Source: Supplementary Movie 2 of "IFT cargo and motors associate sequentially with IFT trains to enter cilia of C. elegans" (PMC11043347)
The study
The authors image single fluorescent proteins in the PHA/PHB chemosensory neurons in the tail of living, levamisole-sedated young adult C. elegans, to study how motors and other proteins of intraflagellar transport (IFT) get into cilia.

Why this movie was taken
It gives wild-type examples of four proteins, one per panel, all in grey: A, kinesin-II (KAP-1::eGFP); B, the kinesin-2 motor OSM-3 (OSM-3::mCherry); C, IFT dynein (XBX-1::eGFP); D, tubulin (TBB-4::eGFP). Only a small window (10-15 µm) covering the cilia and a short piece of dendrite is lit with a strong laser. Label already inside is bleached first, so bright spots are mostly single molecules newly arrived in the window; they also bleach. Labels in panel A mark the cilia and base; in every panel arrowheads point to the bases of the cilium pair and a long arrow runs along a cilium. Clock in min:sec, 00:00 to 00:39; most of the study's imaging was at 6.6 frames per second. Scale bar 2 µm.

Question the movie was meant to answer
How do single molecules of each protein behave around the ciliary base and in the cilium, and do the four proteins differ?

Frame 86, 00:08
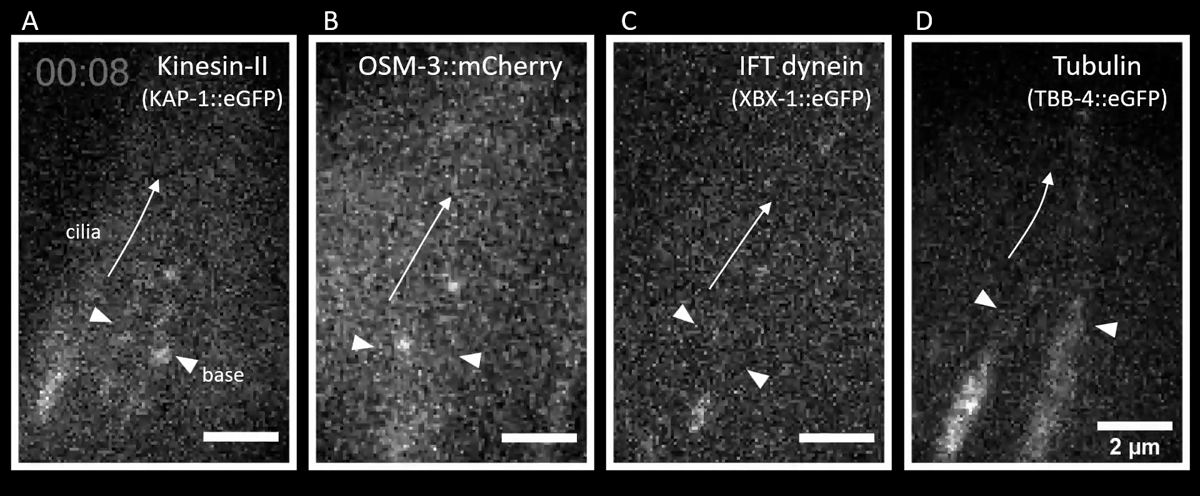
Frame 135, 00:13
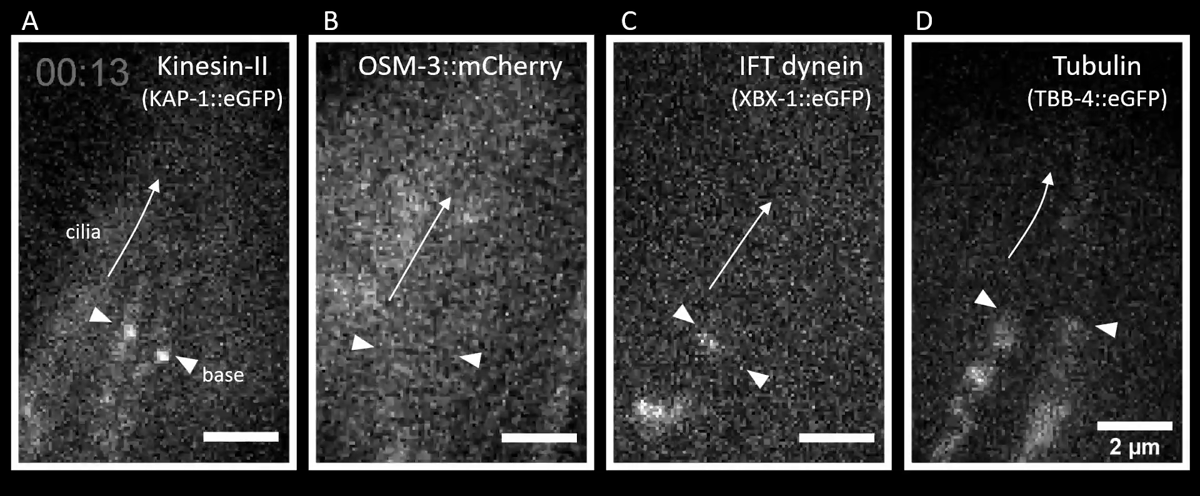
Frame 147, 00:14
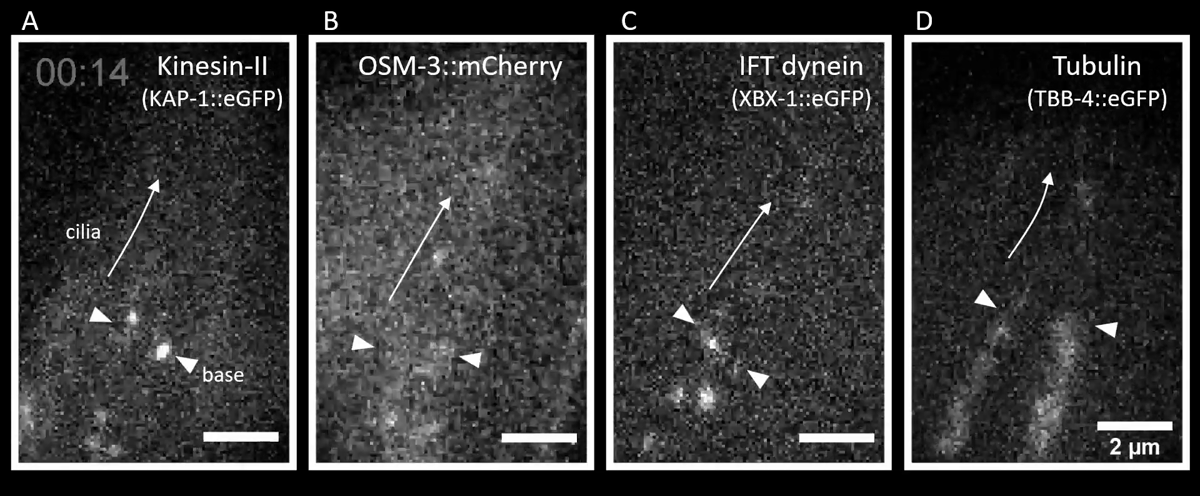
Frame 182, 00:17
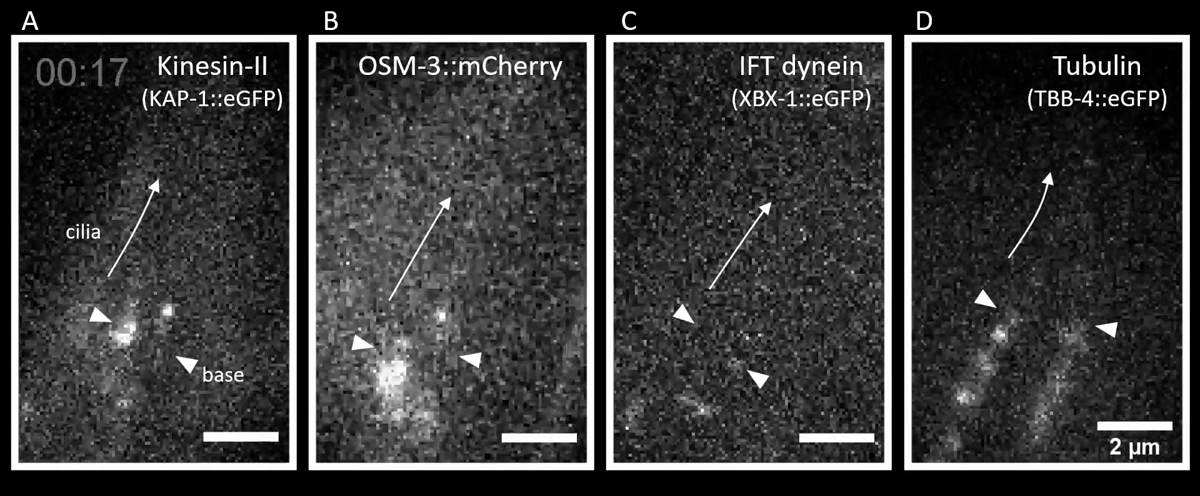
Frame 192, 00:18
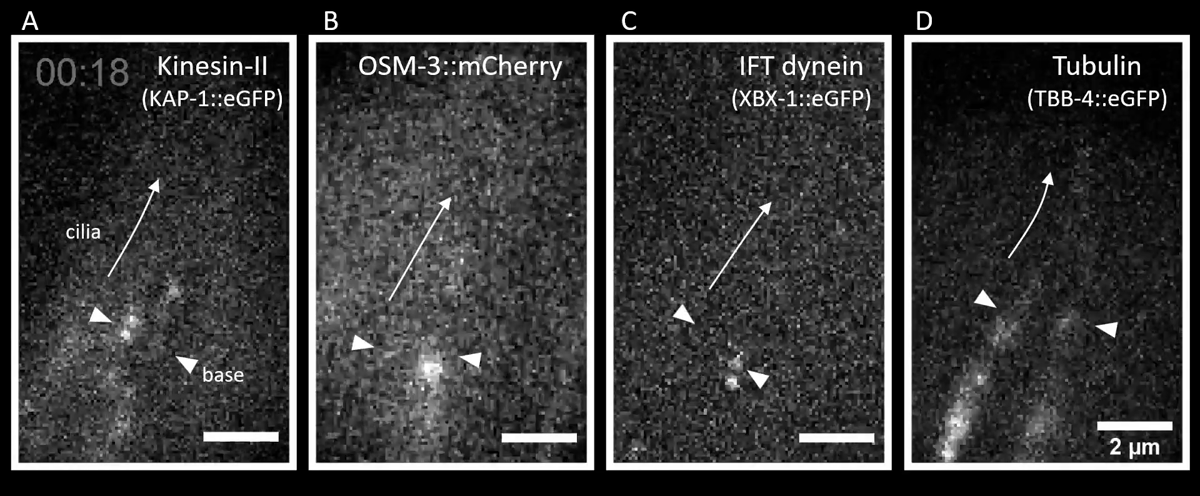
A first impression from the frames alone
Returned kinesin-II may be reused at the ciliary gate without going back to the dendrite. Seen: after an inward run that ends about 00:12, a kinesin-II spot holds at nearly one position at this base (frames 125-159). A spot from the same place then moves into the cilium (frames 159-193). No spot is seen retreating down the dendrite in between. Known: dynein returns kinesin-II, and new motors reach the base through the dendrite. Inference: the gate may keep a returned motor for the next outgoing train. Weak points: the returner crossed an outgoing molecule, and the waiting signal doubled and later halved, so the departing molecule may be a newcomer.

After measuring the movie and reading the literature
One returned kinesin-II may leave again
In one worm cilium a returning kinesin-II motor stopped at the entrance for about 3.5 seconds and a motor then set off inward from the same place, but a second motor arrived meanwhile and the movie cannot tell which of the two left.

Kinesin-II pulls transport trains through the gate of the cilium and is later carried back. The question is whether a motor that has come back can leave again at once.

The key test failed to settle this. A second molecule arrived during the wait, so the claim needs proof of which one left. I first argued from the shift of the centroid that the newcomer docked on the right and the returner moved out. If that were so, two spots should be resolved at f138-139, as in 31 of 40 simulations. They are resolved in 0 of 2 real frames. The two molecules probably overlapped before separating, and their identities are lost there.

What is seen holds up. In one cilium of panel A a spot runs inward from about 2.7 um at f98 to the base at f123 and stays there until f135 within about 1 px. The signal doubles; from f141 two spots 0.2 um apart are clear. One drifts cilium-ward, the other stays. At f159 the signal drops, and one spot goes out about 1.5 um by f192. No spot is seen leaving for the dendrite. Repeated video frames were removed.

This is 1 of about 7 inward runs traced in one cilium. At least 3 of the others reverse outward 0.5-1.5 um short of the base. Supplementary Movie 3 shows no repeat, but its clips are too short.

I put the same-molecule account at about 45%, the newcomer leaving at about 35%, and a hidden substitution near the amplitude dip at f120 at about 15%. For it: the positions are continuous, and the drifting spot links best to the leaving one. Against it: fits are weak at f150-156, f159 is itself better fitted by two spots, and the 1.6 s bleaching time gives one eGFP a 0.3% chance of lasting 9.4 s. Long tracks do occur: up to 8-9 s in Fig. 2b and 6.9 s in the left cilium.

Retention by a gate is untested; rebinding a parked train would look the same.

The paper tracked only entries. Its Fig. 1d shows unmarked inward streaks, Fig. 2 only aligned entry tracks. A review of the group's earlier work already describes kinesin-II cycling between the base and the proximal segment; that original paper could not be opened. In Chlamydomonas, motors are reported to disperse into the cell body. What is left as new is one suggestive, unresolved example of a known cycle.

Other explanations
(a) The newcomer makes the outward run and the returner bleaches or leaves at f158-159: about 35%. For: an independent arrival is seen as the doubling, bleaching is fast, and the two overlap at f138-139. Against: nothing decisive.
(b) Hidden substitution before the doubling (returner lost at f118-121, a diffusing motor docks): about 15%. For: amplitude dip at f120, faster last steps, improbable total lifetime. Against: continuous positions.
(c) Swap with the crossing outgoing molecule at f109-111: under 5%; needs a 0.34 um jump.
(d) Display or duplicate-frame artefact: under 2%; duplicates removed, clipping at 253 included in the fits.
(e) On mechanism: plain detach-diffuse-rebind cycling rather than retention by the gate. Compatible with the best explanation, and the default given earlier work.

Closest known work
Nearest opened: PMC9454703 (review, passages), summarising Zhang et al. PNAS 2021: single kinesin-II detaches, diffuses and reattaches, 'resulting in kinesin-II cycling between the base and the beginning of the proximal segment'. Same: reuse of kinesin-II with the base as one end. Left as new: only a possible single example of a returner held about 3.5 s at the base and leaving again.
PMC8609318 (Zhang et al. 2021 itself): not available, so I cannot rule out that it already shows such a trace.
PMC5451262 (passages): in Chlamydomonas motors disperse into the cell body ('open') while some IFT-B is reused at the base.
PMC5331336 (passages): IFT dynein direction switches; model assumes a 0.5 s turn at the base. Different motor.
PMC11970479 (passages): retrograde events rare under SWIM and not tracked; a returning BBSome stayed stuck in the PCMC.
PMC5662288 (abstract only): Chlamydomonas kinesin-II detaches at the tip and diffuses.

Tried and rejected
The centroid-shift identity test was my main evidence and is withdrawn: its control, whether the two spots should have been resolved at f138-139, came out against it (31 of 40 simulated, 0 of 2 real frames). Duplicate frames as the cause of the hold: rejected. Single spot at f141-144: rejected. Third molecule during the hold: not needed, L plus R is about twice the single amplitude. Match to Fig. 1d: none convincing. Formal step fitting: not run, since amplitude varies with focus and is clipped at f138-158. Tests that cannot be run here: longer-lived dye, transition-zone marker, scoring many returners.

